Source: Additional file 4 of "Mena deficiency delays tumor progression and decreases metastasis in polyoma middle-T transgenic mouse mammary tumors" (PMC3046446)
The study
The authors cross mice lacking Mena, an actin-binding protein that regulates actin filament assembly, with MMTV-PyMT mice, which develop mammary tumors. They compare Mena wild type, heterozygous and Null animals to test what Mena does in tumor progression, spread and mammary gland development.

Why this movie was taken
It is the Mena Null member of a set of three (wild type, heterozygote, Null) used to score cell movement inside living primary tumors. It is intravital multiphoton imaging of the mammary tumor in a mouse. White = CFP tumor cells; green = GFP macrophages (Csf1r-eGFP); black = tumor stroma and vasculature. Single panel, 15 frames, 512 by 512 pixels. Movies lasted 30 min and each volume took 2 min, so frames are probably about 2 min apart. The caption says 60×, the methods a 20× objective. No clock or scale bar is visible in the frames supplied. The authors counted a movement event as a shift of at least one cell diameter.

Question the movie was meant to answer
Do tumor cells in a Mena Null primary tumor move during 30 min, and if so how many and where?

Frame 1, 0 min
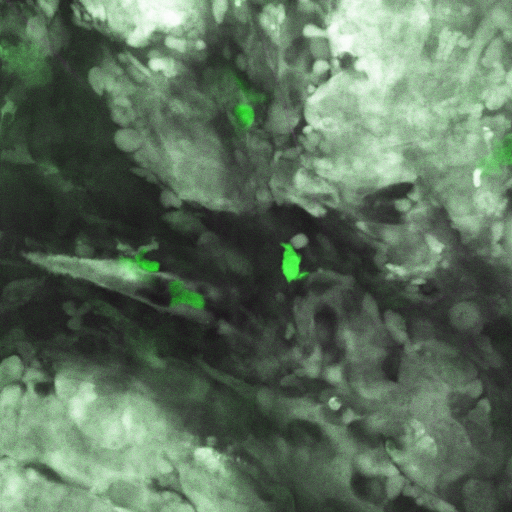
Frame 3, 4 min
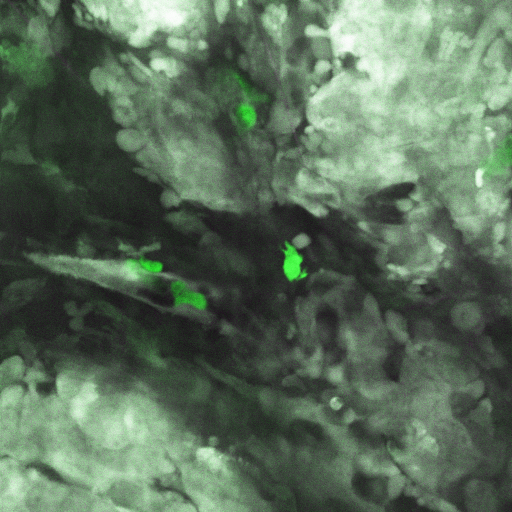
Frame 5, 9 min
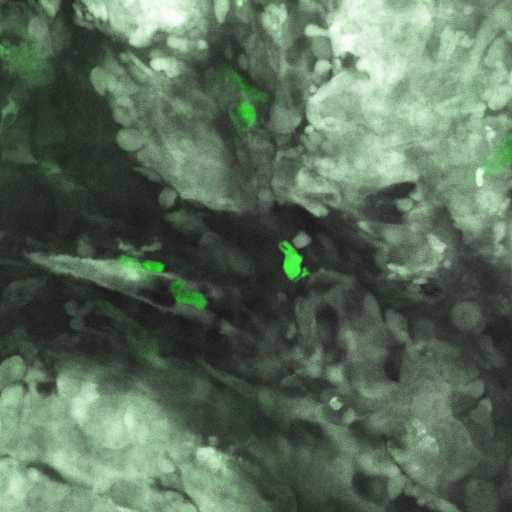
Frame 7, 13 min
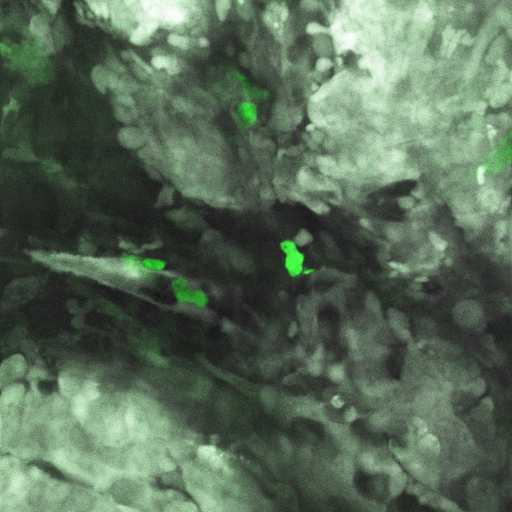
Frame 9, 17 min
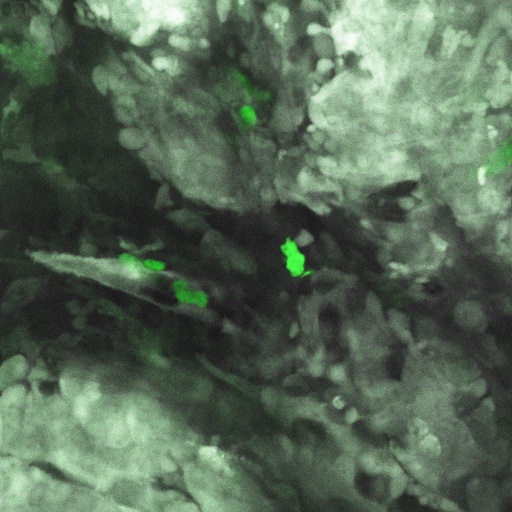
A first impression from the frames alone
A Mena-null tumor cell leaves its nest through rounding, stretching, rear release and slowing. Seen: the cell draws in its link to the nest and is round by 6 min, is angular by 11 min, and is tall and narrow with one end toward the nest until 19 min. It is compact by 21 min and about one cell diameter away from 24 min, while the neighbouring margin cells hold still. Known: Mena supports filament elongation and protrusion, and related proteins, formins or Arp2/3 can also build protrusions. Inference: a complete but slow protrude-and-release cycle may run without Mena, so Mena loss could change the rate or frequency of steps more than the ability to take them. The displacement barely passes the authors' threshold and depends on the starting outline, and a changing optical slice could add to it.

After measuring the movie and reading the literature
Mena-lacking tumor cell slowly leaves its nest
In one movie of a mouse tumor lacking the actin protein Mena, one tumor cell rounds up, stretches, loses visible contact with its nest and moves about one cell width in 30 minutes; the authors had already outlined this cell as moving.

Tumor cells spread by breaking from their neighbours and crawling. Mena helps actin filaments lengthen, and the first reader proposed that one Mena Null cell completes a full crawl cycle. Two limits come first: the volumes are unavailable, so the three-dimensional test cannot be run, and there is one cell in one Null movie.

The observation holds for that 1 of 1 cell. After drift correction its centre moves smoothly by 19 px, 1.10 starting diameters, and slows at the end. A looser threshold gives 0.97, just below the authors' rule. Template tracking gives 18.9 px. It is round at 6 min, angular at 11, tall and narrow at 19, compact at 21, and visible contact with the nest ends between 19 and 21 min. Of 11 other patches, 10 stay within 2.5 px and keep their shape.

Some measurements point the other way. The cell keeps 0.58 of its brightness while seven static sites keep 0.71-1.06, and a nearby nest-edge process disappears. The cell has probably moved partly in depth, or the plane has changed slightly. A focal sweep is unlikely to produce a full-diameter lateral shift beside stable neighbours, but it is not excluded.

The interpretation is only partly supported. Movement without Mena is seen. Protrusion, attachment and rear release as mechanical steps are inferred from outlines. Compensation by VASP, EVL, formins or Arp2/3 is untested. An effect on frequency agrees with the authors' counts, and in cultured cells successive Ena/VASP loss slows but does not abolish movement.

In the Mena heterozygote movie, one cell goes from rounded to wedge-shaped to narrow to compact and moves 28 px. One link in that track is weak, with overlap 0.50, so identity is likely rather than certain. The WT cell examined did not show the series. The shapes are therefore not evidently specific to Mena loss, and step durations cannot be compared.

The paper already holds the event. The Null panel of Figure 3C resembles frames 12-13, and one of its two yellow outlines encloses this cell; the legend states that outlined cells are moving. Figure 3B plots a reduced but nonzero Null count. Figure 5C shows only still images. What remains new is a step-by-step description of one cell.

I score it as a real event already marked by the authors, with low interest. Whether Mena changes how often cells start or how they move needs many cells in the original volumes of all three genotypes.

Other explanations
1. Focal plane sweeping through a fixed slanted or irregular cell (about 10%). For: event brightness falls more than at any of seven static sites, and the L2 process fades to 0.07. Against: 10 of 11 patches keep position and 0.95-0.99 shape correlation, and the shift is smooth and lateral over a full diameter. Not excluded without z-stacks.
2. Passive drag or drift (about 3%). For: slow field drift. Against: it remains after local registration, while the dim cell just below moves 1.5 px.
3. A CFP-positive non-tumor cell, or a cell already free and passing the nest (about 10%; compatible with real movement). For: a dark seam separates most of its border in frames 1-5. Against: CFP is driven by MMTV-Cre, and brightness is continuous with the nest in frames 1-3.
4. Two cells swapped (about 2%). Against: continuous outline frame to frame.

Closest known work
PMC3046446 (opened; source): nearest. Same cell outlined as moving, same reduced-but-present motility. Left as new: only the stepwise shape description of that one cell.
PMC7239657 (opened): stepwise Ena/VASP knockout in B16-F1 cells slows 2D migration (1.44 to about 0.45 µm/min in triple knockouts) without abolishing it; no significant difference in 3D Matrigel invasion; Mena knockout alone costs about 10.6% of speed in NIH 3T3. Same principle; cultured cells.
PMC4227649 (opened): intravital slow (2-15 µm/h) and fast (22-250 µm/h) tumor cell locomotion in mouse mammary carcinoma; no Mena Null comparison in the passages read.
PMC5066228 (opened): Mena11a depletion raises protrusion and motility in epithelial-like cells; one isoform only.
PMC5129016 (opened): MenaINV and invadopodia; Mena Null tissue as an antibody control in the passages read.
PMC2637261 and PMC3908591 were requested but are not in the open collection.

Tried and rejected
Segmentation in a check caught only a fragment of the cell in frames 1-6; those values are not used. Whole-frame drift rejected. Focal sweep judged unlikely as the main cause but not excluded. A Null-specific shape series is not supported, because a Het cell shows a similar one: wedge at frames 6-8, aspect ratio 1.8-1.9 at frames 9-11, 1.2 at frame 13, net 28 px. Against that comparison: its outlines merge with neighbours in early frames, and the frame 8-9 overlap is only 0.50 with area dropping 263 to 147 px, against 0.73-0.98 for the other links. The WT cell moved about 9 px by frames 4-5; its frames 6-7 values merge two cells and are not used. Genotype speed comparison not attempted with so few cells.

